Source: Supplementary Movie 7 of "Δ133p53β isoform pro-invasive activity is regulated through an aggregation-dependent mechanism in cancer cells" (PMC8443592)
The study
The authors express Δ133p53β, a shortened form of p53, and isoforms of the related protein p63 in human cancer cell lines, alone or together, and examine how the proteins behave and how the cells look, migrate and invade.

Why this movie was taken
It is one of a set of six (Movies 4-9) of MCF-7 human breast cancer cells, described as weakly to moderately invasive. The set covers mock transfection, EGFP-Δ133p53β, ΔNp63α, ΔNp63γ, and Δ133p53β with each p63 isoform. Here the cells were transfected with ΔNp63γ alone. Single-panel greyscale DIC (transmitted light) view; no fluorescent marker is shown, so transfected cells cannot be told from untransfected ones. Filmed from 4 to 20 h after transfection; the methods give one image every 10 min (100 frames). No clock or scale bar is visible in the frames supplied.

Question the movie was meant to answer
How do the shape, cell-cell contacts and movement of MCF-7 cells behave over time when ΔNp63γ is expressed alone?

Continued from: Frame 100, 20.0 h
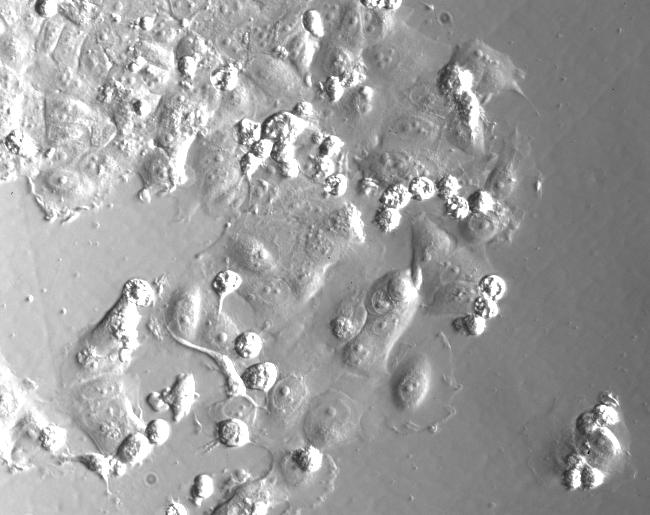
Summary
MCF-7 islands depend on three forces: substrate adhesion, neighbour junctions and actomyosin contraction. At 4.0 h most cells are spread and joined, though some are thick or lobed; several flatten by 5.6 h. From 7 to 10 h single cells round, bleb and sometimes re-spread, and the first lasting rough ball forms on the left margin by 8.2 h. The neighbouring upper island and the central one, separated by a narrow cleft at 10.1 h, touch at about 11.4 h and form one continuous sheet by 13.7 h, so living edges advance together.

An internal gap opens from about 7 h and widens from 10 h as cells contract, lose anchorage and become rough balls, probably dying. These accumulate through 13.7 and 17.1 h to 20.0 h, when the lower sheet is open and partly strand-like. Meanwhile cells keep dividing: five divisions are clear (two bodies at about 8.7, 11.3, 12.1, 18.2 and 19.0 h) and two more are probable (7.7 and 15.6 h). The isolated clump flattens by 13.7 h, then contracts again. The system therefore combines spreading, division and local loss, with the flat core still cohesive.

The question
The movie answers partly. Cells in this culture remain largely epithelial: flat and nucleated, with broad lamellae and shared borders (10.1, 13.7 h), and no living cell visibly leaves its island. Movement is local protrusion, retraction and island merging. Contacts do loosen, but mainly around contracting or balled cells (17.1, 20.0 h), and spindle shapes or long processes do not lead to sustained migration.

The companion mock movie (Movie 4) differs: its sheet stays continuous, expands and divides, with few lasting balls. Thick, high-relief material changes from about 8 to 7% of the mock field between 4 and 20 h, but from 18 to 20% here. The loss is therefore greater here than in mock cells, but it is not specific to ΔNp63γ: rough balls also accumulate with ΔNp63α (Movie 6) and with EGFP-Δ133p53β (Movie 5), where several of the balls are fluorescent. Expression or plasmid load could explain this as well as p63 activity. Each condition is one field, the starting islands differ, and transfected cells here are unmarked. In other epithelial lines, removing p63γ slows proliferation and migration (PMC5667965), so a simple toxic action of ΔNp63γ is not expected. An empty-vector control and a marker are needed.

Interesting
1. Rough balls often persist for hours and gather in rows rather than breaking up (left margin from 8.2 h; rows 13.7–20.0 h). MCF-7 cells lack caspase-3 protein yet still respond to apoptotic stimuli (PMC2376174), which might make their apoptosis incomplete; poor clearance is another explanation. The persistence is fairly certain, death is probable, the mechanism is a guess. Test: annexin V and viability dye, caspase inhibitor, caspase-3 restoration, empty-vector control.

2. Rounding has three outcomes: smooth spheres on retraction fibres mostly divide, rough balls mostly stay balled, and a few contracted cells re-extend (the inner ball of 7.2 h, which later broke up; what appears to be the upper daughter, knobbly at 14.7 h and extended by 15.3–16.3 h). Contraction is thus not always commitment to death, with moderate confidence. Test: a live myosin or ROCK activity reporter with a death dye and a chromatin marker, plus ROCK inhibition.

3. Loss seems to spread along gap edges from 11 to 15 h, including a transient contraction of a new daughter. Broken junctions may transfer tension or remove survival signals from neighbours; independent stress in clustered transfected cells could look the same. Confidence is low. Test: tagged ΔNp63γ and E-cadherin imaging, traction measurements, and laser ablation of single cells in mock cultures.

